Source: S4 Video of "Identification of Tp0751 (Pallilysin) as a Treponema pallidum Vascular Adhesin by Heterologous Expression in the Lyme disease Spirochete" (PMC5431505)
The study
The authors express Tp0751, a surface protein of the syphilis spirochete Treponema pallidum, in a culturable Lyme disease spirochete, Borrelia burgdorferi, and test whether it affects how the bacteria interact with blood vessel walls, in flow chambers and in live mice.

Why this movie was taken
It is one of three representative intravital movies (S4 to S6). A dermal postcapillary venule in the flank skin of a live, anaesthetised C57BL/6 mouse is filmed by resonant-scanning confocal microscopy, 5 to 20 min after tail-vein injection of GFP-expressing B. burgdorferi (green) mixed with 2 MDa Texas Red dextran (red, marks the blood plasma). The strain is not labelled: it may be the BBK32-deficient, non-infectious parent, the parent expressing Tp0751 or the B. burgdorferi protein BBK32, or an infectious control. Single panel, a narrow strip within a black square. The printed clock runs from 0 to about 2 min 4 s; acquisition was at 30 frames per second. Scale bar 25 µm.

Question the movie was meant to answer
Do circulating bacteria of this strain interact with the venule wall under blood flow, how often, and how do they move?

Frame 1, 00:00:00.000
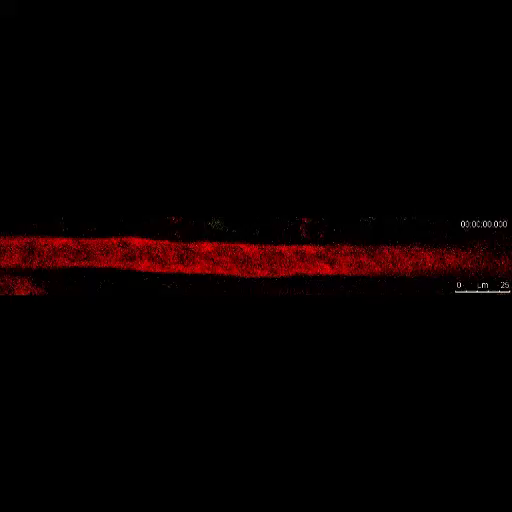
This is a dermal postcapillary venule, about 15 µm wide, draining blood from skin capillaries at low shear. Its wall is a thin endothelium with a surface glycocalyx and plasma fibronectin bound to it, backed by basement membrane and pericytes. Leukocytes normally leave the blood in such venules, and *B. burgdorferi* is known from other work to attach there too. The spirochete is long, thin and driven by internal flagella, but flow would sweep it past unless surface adhesins catch the wall. BBK32 does this by binding fibronectin and glycosaminoglycans, giving brief tethers, slower dragging or arrest. The experiment asks whether Tp0751 can replace that grip in a strain lacking BBK32; which strain we are watching is unknown.

At the start the venule is filled with blood and its barrier looks intact: the 2 MDa dextran fills the lumen and stops sharply at both walls, with no obvious plume into the dermis. Plasma signal is patchy and somewhat weaker along the axis, probably because red cells exclude dextran and travel centrally, leaving a plasma-rich layer by the endothelium. I see no distinct GFP-positive spirochete on the wall or in the lumen; the faint specks are not bacterium-shaped. One frame cannot show flow direction or speed, and free bacteria may pass too quickly to register.

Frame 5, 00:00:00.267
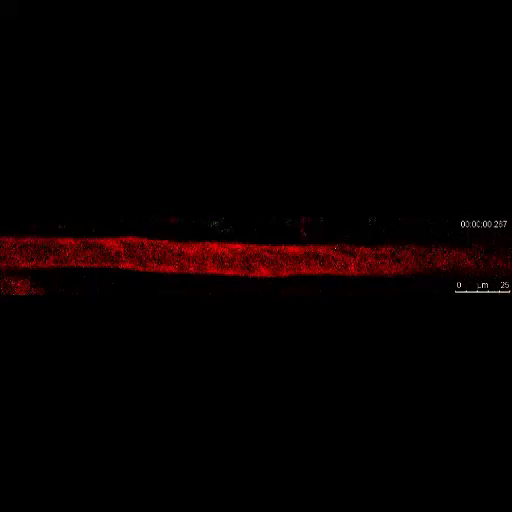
Blood keeps occupying the venule, and no bacterium has yet engaged its wall: I see no GFP-positive, spirochete-shaped body at the endothelium or in the lumen. That says little about the strain's adhesiveness, because a quarter of a second samples few passing bacteria, and an untethered one could cross this stretch between the frames shown.

The dextran pattern inside the lumen has rearranged, with darker mottling along the axis and brighter plasma beside parts of both walls. This fits the earlier idea of red cells travelling centrally and being replaced by new ones, although noise contributes and two frames cannot give flow direction or speed. The overall dimming is probably a small focus or signal change rather than plasma loss, since the patches outside the vessel fade too. The venule keeps its width and sharp plasma boundary, so there is no sign of constriction or leak.

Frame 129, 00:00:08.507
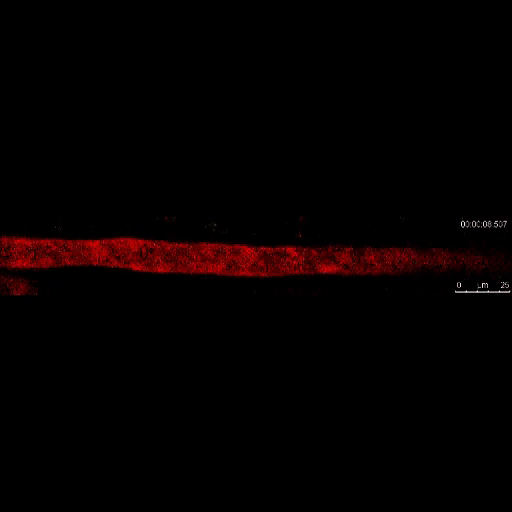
Blood carries a GFP-positive spirochete through the venule within the first second, and it does not take hold. A faint trace at one end at 0.50 s is followed by a bright, thin, strongly bent bacterium, at least 20 µm long, lying mid-venule at 0.77 s. By 1.07 s it is about 80 µm farther toward the tapering end, and by 1.30 s it has all but left. This gives the flow direction and a speed of roughly 270 µm/s, far above spirochete swimming (a few µm/s), so the blood is moving it.

The cell spans most of the lumen, with its ends near both walls and its middle bowed downstream. Flow is fastest along the axis and slowest at the wall, so this is the bend expected of a long flexible cell carried across that gradient. Its ends may brush the endothelium, but nothing shows them gripping.

For the rest of these eight seconds no GFP-positive body appears. Dextran-poor patches, probably red cells, keep rearranging, and the plasma-rich layer by the wall is uneven at best. Dextran stays within the wall, with no gross leak.

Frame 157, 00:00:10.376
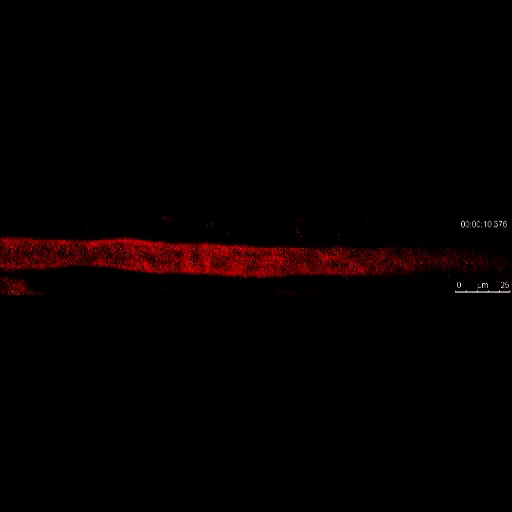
Blood keeps streaming through the venule, and no spirochete engages its wall in these two seconds. The dextran-poor patches, probably groups of red cells, are fully rearranged within about 0.3 s, too fast for stagnant blood. This strengthens the case for continuous perfusion, although no patch can be followed to give direction or speed.

No GFP-positive, elongated body holds to or creeps along the endothelium, so a bright bacterium tethered in this focal plane for more than about half a second should have shown up. Briefer contacts, freely carried bacteria and cells bound to wall above or below focus remain possible.

A faint green-channel patch keeps flickering at one fixed place in the dermis, outside the plasma boundary. It is probably autofluorescence from a tissue structure or cell; it lacks a spirochete's shape and does not count as a vessel interaction. The venule's width and dextran barrier are unchanged.

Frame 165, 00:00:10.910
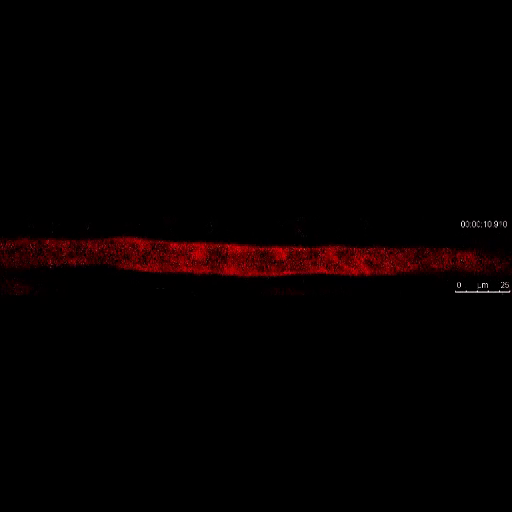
The venule stays perfused, and no spirochete catches its wall in this half second: no GFP-positive, elongated body appears on the endothelium or persists in the lumen. Plasma and the dextran-poor patches, probably groups of red cells, have again been fully redistributed. Plasma-rich pockets now sit between darker stretches, some against one wall, as expected if red cells pass in irregular groups. The pattern changes too much between views to give direction or speed.

Dextran dims at one end of the venule and in the separate plasma-filled structure beside it, probably a neighbouring vessel, while the opposite end brightens slightly. Plasma loss or constriction would not readily explain this paired change. More likely the skin tilted slightly through the focal plane, perhaps with breathing, which would also account for the apparent narrowing at the dim end. Bacteria bound to out-of-focus wall there could therefore be missed. I see no leak into the dermis.

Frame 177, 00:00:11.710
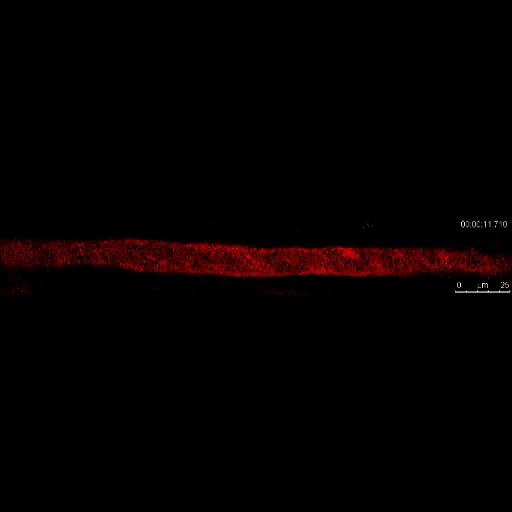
Blood keeps flowing through the venule, and no spirochete takes hold of its wall over this 0.8 s. I see no GFP-positive, elongated body that stays on or creeps along the endothelium; isolated pale specks do not recur in place and look like detector noise. A bright, in-focus tether lasting much of this interval is therefore unlikely, but shorter contacts and freely carried bacteria are not excluded.

Mid-venule, plasma-rich pockets that had spanned much of the lumen give way within about 0.3 s to a dextran-poor core edged by brighter plasma at both walls. Red cells probably arrived there, travelling centrally and displacing dextran. This gives the wall-side plasma layer some local support, though it remains uneven. Bright pockets reappear at different places, but I cannot match them confidently enough to give direction or speed.

The venule's width and dextran boundary persist, with no sign of constriction or gross leak.

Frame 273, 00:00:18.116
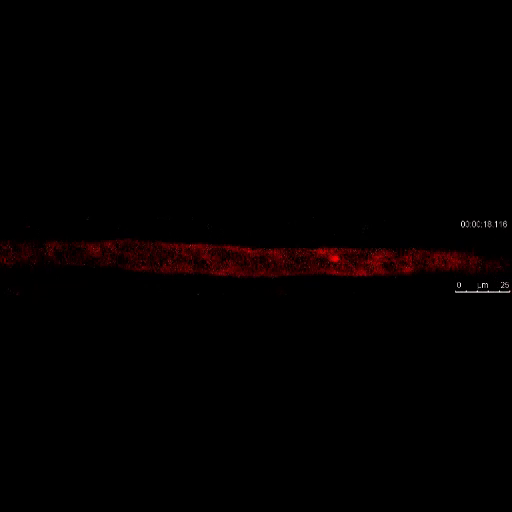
Blood keeps perfusing the venule, and over these six seconds no spirochete gains a hold on its wall. I see no GFP-positive, elongated body on the endothelium in views about 0.3 s apart. The one exception in the GFP channel is a bright spot only 2–3 µm across at 14.7 s, inside the lumen near the tapering end, absent in the views just before and after. It may be part of a spirochete crossing the focal plane, but with one view and no recognisable shape it cannot be told from debris or a detector event.

Plasma-rich and dextran-poor patches are replaced throughout, while a brighter plasma rim repeatedly returns along one wall mid-venule. That supports a patchy, cell-poor layer beside the endothelium, the zone where a bacterium would have to make contact.

In the last 0.3 s, dextran dims along the venule and in the neighbouring vessel together, so a focus shift, perhaps from breathing, is likelier than plasma loss. Against this, one compact dextran-bright spot a few micrometres across appears in the lumen. It is probably a plasma pocket between blood cells, or a dextran clump or dextran-laden cell passing by; it lacks GFP and is not a bacterium.

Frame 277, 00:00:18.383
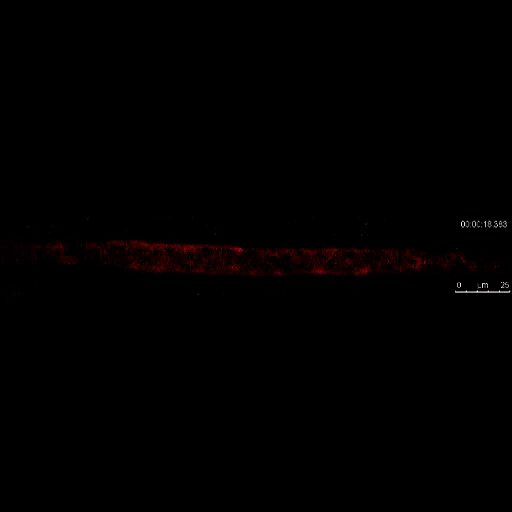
Blood flow has cleared the compact dextran-bright body from the lumen within 0.27 s, so it was probably a plasma pocket, dextran clump or dextran-laden cell in transit rather than something stuck to the endothelium. A focus shift could also have hidden it, and with no matching spot elsewhere in the venule it gives no direction or speed.

Dextran has dimmed along the whole venule, most at its two ends, while the wall outline mid-venule stays in place. Tissue motion through the focal plane still explains this better than plasma loss or constriction, and no dextran appears in the dermis. The remaining signal sits mostly in patches beside both walls around a dextran-poor core, which fits red cells travelling centrally, though the weak signal makes the pattern less reliable.

No GFP-positive spirochete is visible on the wall or in the lumen, but with focus probably displaced, this brief absence adds little about the strain's adhesiveness.

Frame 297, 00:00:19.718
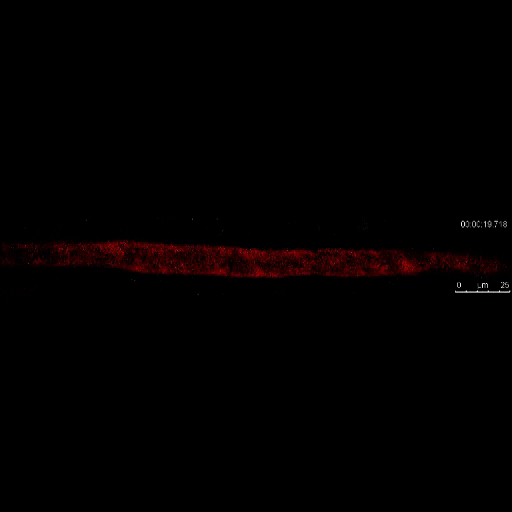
The venule regains only part of its plasma signal after a deep, brief fade, so the blood column was never lost and leakage or lasting constriction is an unlikely cause. Dextran falls almost to nothing near 18.7 s, especially at both ends, then returns mid-venule within about 0.25 s and more slowly at the ends. At 19.7 s it is brighter than at 18.4 s, but mid-venule is still at about half its level before the fade and one end lower still. The skin therefore probably moved through focus, with a breath or a twitch, and did not settle back to the same plane. The mid-venule keeps its width to within about a micrometre at the dimmest moment, with dextran left mostly along both walls, so a dense group of red cells displacing central plasma may have contributed.

As signal recovers, plasma-rich pockets form and vanish within about 0.3 s, some spanning the lumen, as expected if blood is still flowing.

No GFP-positive, elongated spirochete appears on the endothelium as it comes back into view, so none was left attached in this visible wall. Bacteria at the dimmest moment, or on wall still out of focus, could have been missed.

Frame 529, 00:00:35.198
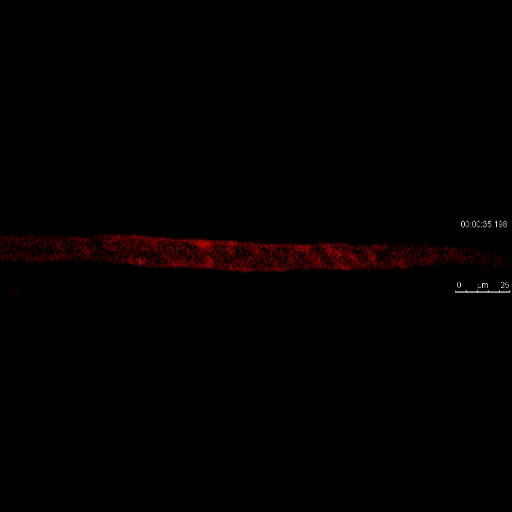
Blood keeps perfusing the venule, and for another 15 s no spirochete establishes a lasting hold on its wall. I see no GFP-positive, elongated body that recurs on the endothelium or creeps along it. The views are about 2.5 s apart, so an in-focus arrest or drag lasting longer than that should have appeared at least once. Sub-second tethers, fast passages and bacteria bound outside the focal plane remain untested. About 35 s without a visible long-lived attachment suggests such events are rare here, but it does not identify the strain.

Plasma-rich pockets and dextran-poor patches take a different arrangement in every view, sometimes hugging one wall and sometimes spanning the lumen, which fits irregular groups of red cells still passing. Both walls shift sideways together by about 3 µm while the lumen keeps its width, so the skin has drifted and the vessel has neither constricted nor dilated. Dextran stays confined within the wall, with no gross leak.

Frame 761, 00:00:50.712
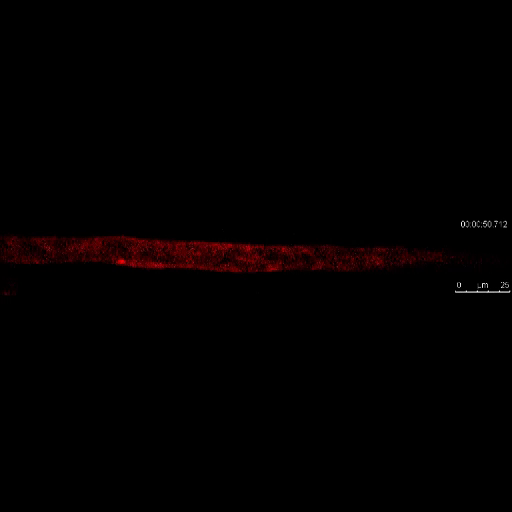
A GFP-positive spirochete reaches the venule wall and is briefly held back by it, the likeliest vascular interaction so far. It enters at 37.90 s, obliquely placed, with its broad leading end beside one wall, and moves about 43 µm in the next quarter second, near 180 µm/s. At 38.13 s it is folded against the endothelium, a bright part lying along the wall and a thinner limb angled into the lumen. Over the next 0.57 s a fainter GFP-positive strand, presumably the same bacterium, advances only 9–10 µm per view, about 30 µm/s. It then moves another 41 µm by 38.94 s, back to about 175 µm/s, and is gone by 39.2 s.

Fast, slow, fast fits a tether that formed, slipped and let go. The strand is dim and seems to lie within the lumen during the slow phase, so the hold was probably on wall above or below the focal plane. Continuity across these gaps is inferred. The whole passage, about 100 µm in one second, sits at the edge of what earlier skin work called transient interactions, under a second per 100 µm, and well short of dragging at 3–20 s (PMC2542414). One such event cannot identify the strain.

The dextran-bright spot beside the wall at the end lacks GFP and is probably plasma or a dextran-laden cell.

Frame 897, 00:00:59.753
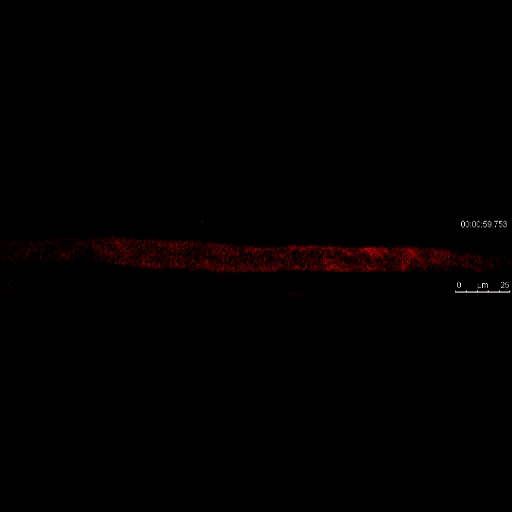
The venule stays perfused, and over these nine seconds no spirochete gains a lasting hold on its wall. With views about 1.5 s apart, no GFP-positive, elongated body appears on the endothelium, so an in-focus arrest or drag lasting longer than that is unlikely; shorter tethers could be missed. The brief visit at 37.9 s remains the only candidate contact in the first minute.

The dextran-bright spot beside the wall is gone within 1.6 s, so it was not firmly stuck; a plasma pocket or passing dextran-laden cell still fits. Near 53.6 s, plasma pockets alternate with dextran-poor patches along much of the lumen, as expected if red cells pass in clusters separated by plasma.

By the end, one end of the venule has dimmed while the opposite, previously faded end gains bright plasma and sharper walls. The skin probably tilted through focus, so that end's earlier taper was largely optical rather than constriction. A faint dextran patch now outside the wall is probably another vessel entering focus, since no plume joins it to the venule.

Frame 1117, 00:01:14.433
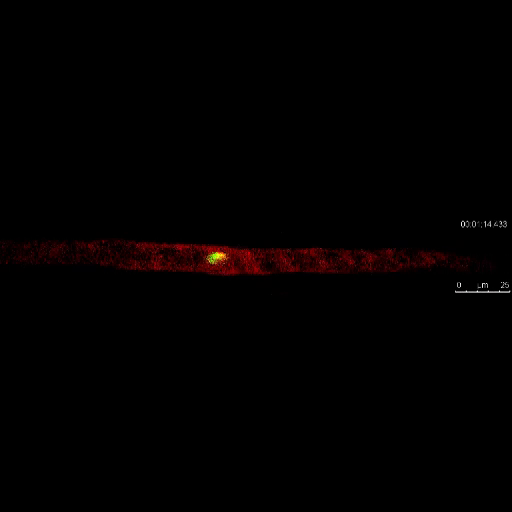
Blood sweeps a compact GFP-positive body into the venule. It first shows, partly, at the upstream end near 1:14.2, and 0.27 s later sits mid-venule, about 98 µm on, which is roughly 370 µm/s in the same direction as the earlier bacteria. It is about 10 µm long and 5–6 µm thick, too broad for a single extended spirochete. A *B. burgdorferi* bent or tumbling in flow is the simplest reading; a small clump or a leukocyte carrying bacteria remains possible. Its brightness in the dextran channel is weak evidence for uptake by a phagocyte, because the thin, clearly spirochetal bodies earlier in the movie also stand out from the plasma in that channel, so signal crossover is likelier.

The body lies a few micrometres inside the nearer wall and is travelling at flow speed, so it shows transport rather than adhesion.

Beforehand, no other GFP-positive body was visible. Near 1:07 a compact dextran-rich, GFP-negative spot slid along the opposite wall at about 220 µm/s for three views, a rough measure of how fast material moves beside the endothelium. The venule's dextran boundary holds.

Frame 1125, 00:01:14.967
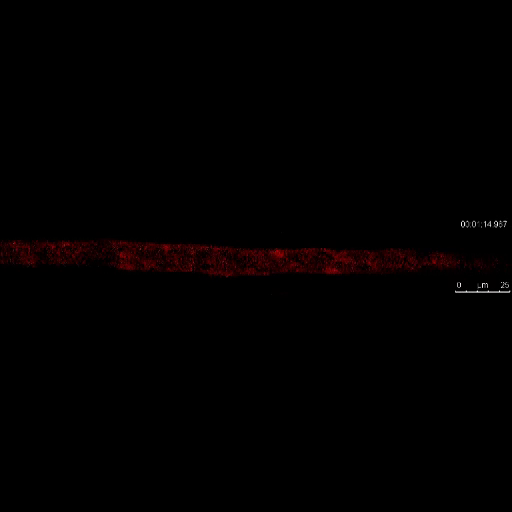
The GFP-positive body did not hold to the venule wall: the blood carried it off. About 0.3 s after its appearance mid-venule, a fainter GFP-positive body of similar size sits about 130 µm farther toward the tapering end, and 0.23 s later it is gone. Taken as one body, it moved at roughly 430 µm/s, a little faster than on its way in and in the same downstream direction as the bacteria at 1 s and 38 s. That is far faster than spirochete swimming (a few µm/s) or leukocyte rolling, so flow did the work. Its dimming fits the poorer focus at that end. With no slowing between the three places it was seen, there is no sign of a tether, though a contact shorter than the gaps cannot be excluded.

The speed does not settle whether it was a tumbling *B. burgdorferi*, a clump or a bacterium-carrying leukocyte, but a bent bacterium needs the fewest assumptions. Plasma pockets keep rearranging, and dextran dims overall mid-venule without visible leak.

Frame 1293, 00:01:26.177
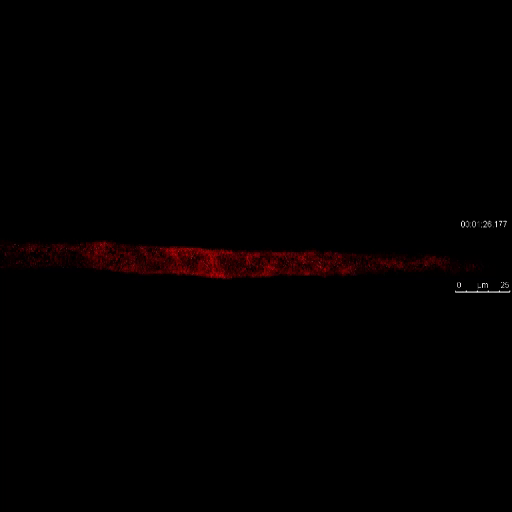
A second spirochete follows within half a second of the first, and this one travels along the venule wall without stopping. At 1:15.23 a GFP-positive body about 10 µm long lies against one wall, its upstream end on the endothelium and its brighter end angled inward. At 1:15.53 a thin, straight bacterium about 20 µm long lies beside the same wall about 92 µm downstream, again with its upstream end at the wall and its leading end a few micrometres into the lumen. By 1:15.8 it is gone. If this is one cell, it moved at roughly 310 µm/s, no slower than a dextran-bright spot that slid beside the wall at about 220 µm/s near 1:07. Its posture would suit a trailing end brushing the endothelium, but the speed shows no measurable braking. Earlier skin work counted wall-associated passages under a second per 100 µm as transient interactions (PMC2542414), so this may qualify as one.

For the remaining 10 s no GFP-positive body appears. Dextran repeatedly forms a thin, brighter rim along parts of both walls around a mottled, dextran-poor core, supporting red cells travelling centrally. By the end, a plasma-rich band spans the lumen, probably a gap between groups of red cells. The wall holds, with no gross leak.

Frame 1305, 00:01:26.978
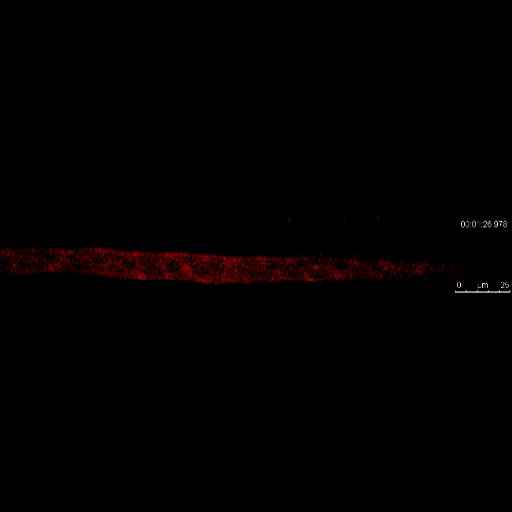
Blood swept the plasma-rich band out of the mid-venule within 0.27 s, leaving a dextran-poor core edged by brighter plasma at parts of both walls, so another group of red cells had probably moved in. At the tentative 430 µm/s, the band would travel about 115 µm in that time, so its complete replacement fits brisk flow without independently confirming speed or direction. Small plasma pockets keep forming, and the shallow outward bow in the wall stays relatively dextran-rich, mildly supporting the idea that red cells enter it less often.

In the last 0.23 s both walls shift sideways together by about 2 µm while the lumen keeps its width. The skin therefore moved, perhaps with a breath, rather than the venule changing calibre, and no dextran leaks out.

No GFP-positive spirochete appears on the endothelium or in the lumen. A visible hold lasting longer than about 0.3 s is unlikely here, but briefer tethers could be missed.

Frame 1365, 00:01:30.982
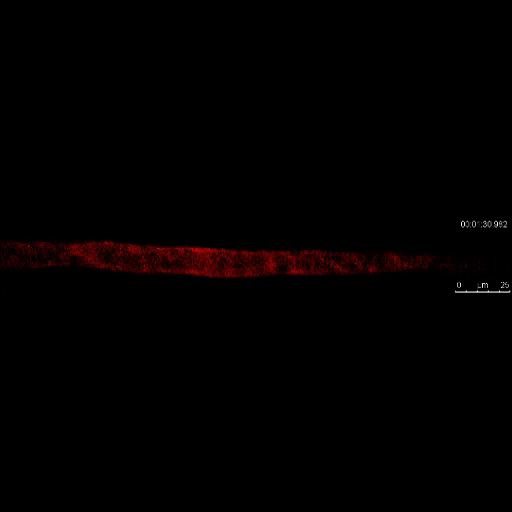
Blood keeps perfusing the venule, and no spirochete takes hold of its wall over these four seconds. No GFP-positive body appears on the endothelium or in the lumen in views about 0.3 s apart, so a visible tether, arrest or slow drag lasting longer than that is unlikely. A very fast passage, or a bacterium on wall outside the focal plane, could still be missed.

The plasma pattern keeps changing. At the end, a broad plasma-rich stretch fills much of the mid-venule, brightest along one wall, probably another gap between groups of red cells.

Both walls move sideways together by about 3 µm within roughly 1.4 s, then hold for over 2 s while the lumen keeps its width. This returns them to where they lay just before the jump near 1:27, so the skin was displaced and came back within about 1.5 s. A single breath or twitch fits that better than a lasting shift. Dextran stays confined, with no visible leak.

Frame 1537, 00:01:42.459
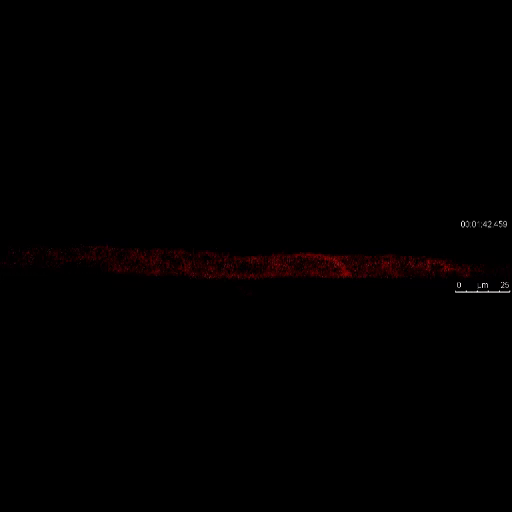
Blood keeps perfusing the venule, and for another 11 s no spirochete gains a lasting hold on its wall. I see no GFP-positive, elongated body on the endothelium or in the lumen in views about 1.9 s apart, so an in-focus arrest or drag lasting longer than that is unlikely. Briefer tethers and free passages could be missed, so this still cannot identify the strain.

Plasma-rich pockets and dextran-poor patches are rearranged in every view, as expected from passing groups of red cells. At the end, a narrow plasma-rich band runs beside one wall and curves across to the other, probably plasma squeezed between cell groups or around a larger cell such as a leukocyte. It lacks GFP, and one view cannot show its movement.

In the last 1.9 s, dextran dims at one end while the opposite, tapering end gains signal, and the walls shift by 1–2 µm. This repeats the pattern near 60 s and again favours skin tilting through focus over constriction or plasma loss. Attached bacteria could now be hidden at the dim end.

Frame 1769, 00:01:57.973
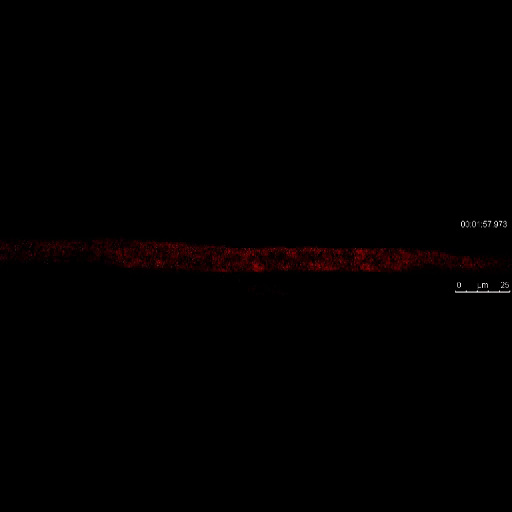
Blood keeps perfusing the venule, and for another 15 s no spirochete gains a lasting hold on its wall. I see no GFP-positive, elongated body on the endothelium in views about 2.6 s apart, so an in-focus arrest or longer drag is unlikely; briefer tethers and free passages could be missed. After nearly two minutes, long-lived attachment looks rare or absent in the visible wall, though this cannot identify the strain.

The curved plasma band is gone by the next view, so it did not outline a firmly arrested leukocyte. Plasma pockets then alternate with dextran-poor patches, as expected from irregular groups of red cells. The dextran-bright spot beside one wall at the end lacks GFP and is probably plasma.

Both walls move sideways together by about 3 µm within 2.7 s and stay there with the lumen width unchanged, so the skin shifted again. Faint dextran outside the venule briefly forms a slender streak, then fades; with no plume joining them, a neighbouring vessel passing through focus fits better than leakage.

